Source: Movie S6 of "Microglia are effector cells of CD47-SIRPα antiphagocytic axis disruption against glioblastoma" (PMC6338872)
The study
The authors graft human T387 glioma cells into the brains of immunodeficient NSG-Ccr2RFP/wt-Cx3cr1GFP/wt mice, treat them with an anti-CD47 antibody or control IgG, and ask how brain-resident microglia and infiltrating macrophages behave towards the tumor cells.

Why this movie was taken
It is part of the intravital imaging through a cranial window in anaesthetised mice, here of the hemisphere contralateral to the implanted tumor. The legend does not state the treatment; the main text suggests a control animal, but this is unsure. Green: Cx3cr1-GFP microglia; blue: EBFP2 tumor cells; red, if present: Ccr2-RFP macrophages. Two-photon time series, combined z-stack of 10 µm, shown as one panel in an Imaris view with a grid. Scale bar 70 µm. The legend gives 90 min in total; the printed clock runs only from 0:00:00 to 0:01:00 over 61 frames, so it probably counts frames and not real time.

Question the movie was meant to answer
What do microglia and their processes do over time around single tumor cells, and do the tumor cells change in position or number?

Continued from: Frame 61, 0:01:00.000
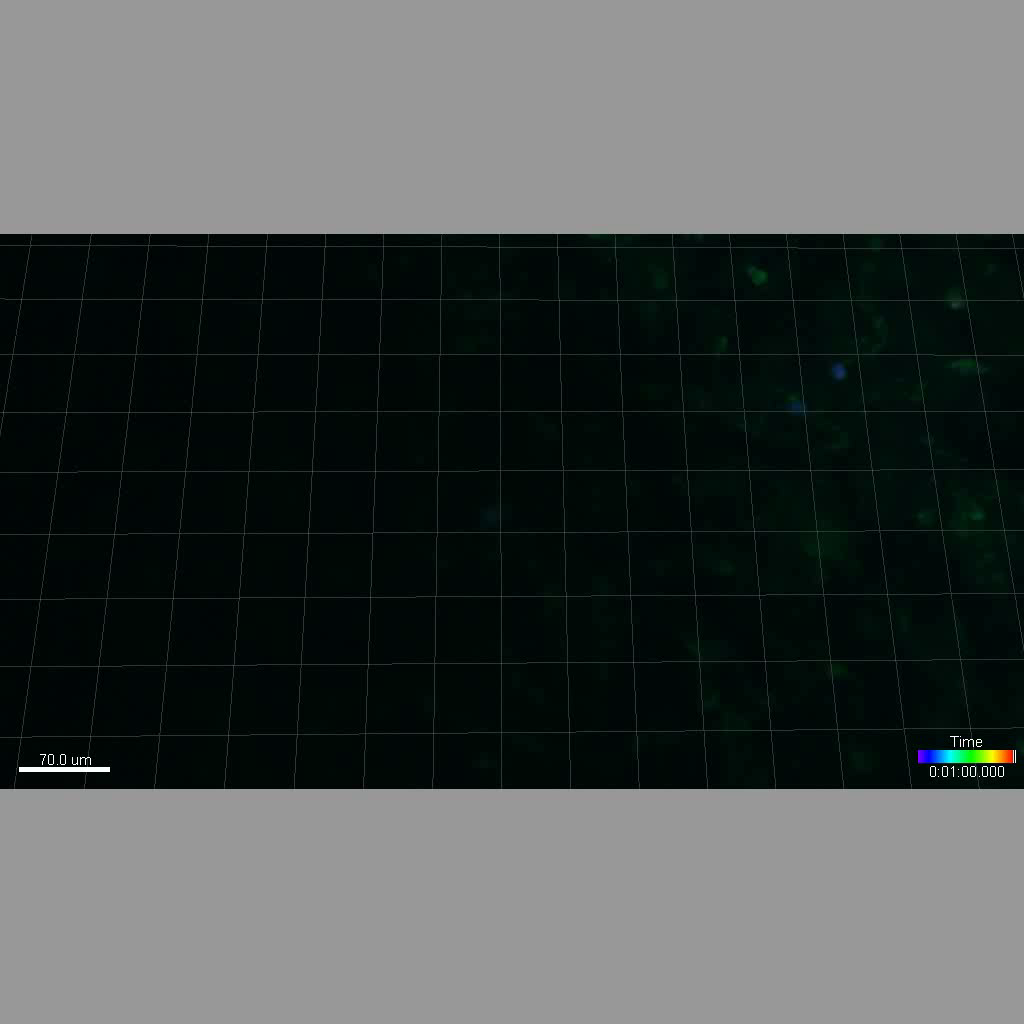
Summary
Microglia hold separate territories in this cortex, their GFP-filled somata staying put while branched arbors reach between them. In other cortex, such processes sample tissue continuously and steer toward ATP through P2Y12. Here spaced, largely ramified cells are present from 0:00. At 0:17 the tissue in view changes abruptly, so earlier cells can't be followed further. From then on the slab drifts slowly in depth, and most microglia seen at 0:17 have left view by 0:50. As it drifts, EBFP2-channel bodies come into view one after another: a mass beside the upper-left vessel, a smaller body near it, a candidate tumor cell below the capillary-like profile from about 0:32, and two bodies at the upper right. Beads of microglial process appear around three of these before the body itself fills in. The same beads elsewhere resolve into a microglia's own soma and arbor, so they are not proof of convergence. Somata shift together, consistent with tissue motion. From about 0:50 the fading is strong, left side first, probably through failing light or focus. At an assumed 1.5 minutes per frame, the last 43 frames span about 65 minutes.

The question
The movie answers partly. Microglial somata stay in place relative to one another within each stretch, and processes come close to EBFP2-channel bodies without visible engulfment. The authors' legend reads this as single tumor cells being scanned continuously but not phagocytosed, with one coming up mid-field in the second half. The body beside the capillary fits that cell: it grows from about 3 µm at 0:31 to 19–21 µm by 0:50, then stays intact while in good view. A claw of processes lies against it at about 0:44, and a GFP-positive spot sits on the patch beside the bent cell from about 0:51, though superposition remains possible for both. No body moves relative to its neighbours. The rise in visible bodies is better explained by depth drift than by invasion or division, because the smaller upper-left body widens and then shrinks away as the slab passes. The 0:17 change, the drift and the late fading prevent a reliable count over 90 minutes. An unstated treatment also prevents any conclusion about anti-CD47.

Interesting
First, process beads appear before the EBFP2-channel body at three sites: the smaller upper-left body at about 0:30, the capillary site at 0:31 and the patch beside the bent cell at 0:37. Microglial tips may cap tumor cells without engulfing them, or overlying arbors may simply be cut first. Confidence is low to moderate. Deeper, drift-corrected stacks with P2Y12 blockade or an ATP sensor would test it.

Second, several somata carry EBFP2-channel signal that travels with them, at both 0:00 and 0:17. It could be ingested tumor material or autofluorescent lysosomal content. Many of these spots, and the compact body at the upper right, also carry signal in a third channel, unlike the body by the capillary, which favours broad autofluorescence or Ccr2-RFP for some of them. Tumor-free controls, spectral imaging, and CD68 staining with a human-specific tumor marker would separate these.

Third, elongated GFP-positive cells follow dark bands at 0:00 and the upper-left band at 0:17, where EBFP2-channel signal lies at the wall and thickens into a mass at least 30 µm wide by about 0:31. The GFP cells may be perivascular macrophages or vessel-associated microglia, and the mass could be tumor cells using the vessel, or collagen and autofluorescence. Vascular association is moderately likely, tumor identity uncertain. A vessel dye, CD206 and P2RY12 staining, and excitation-wavelength shifts to identify second harmonic would help.

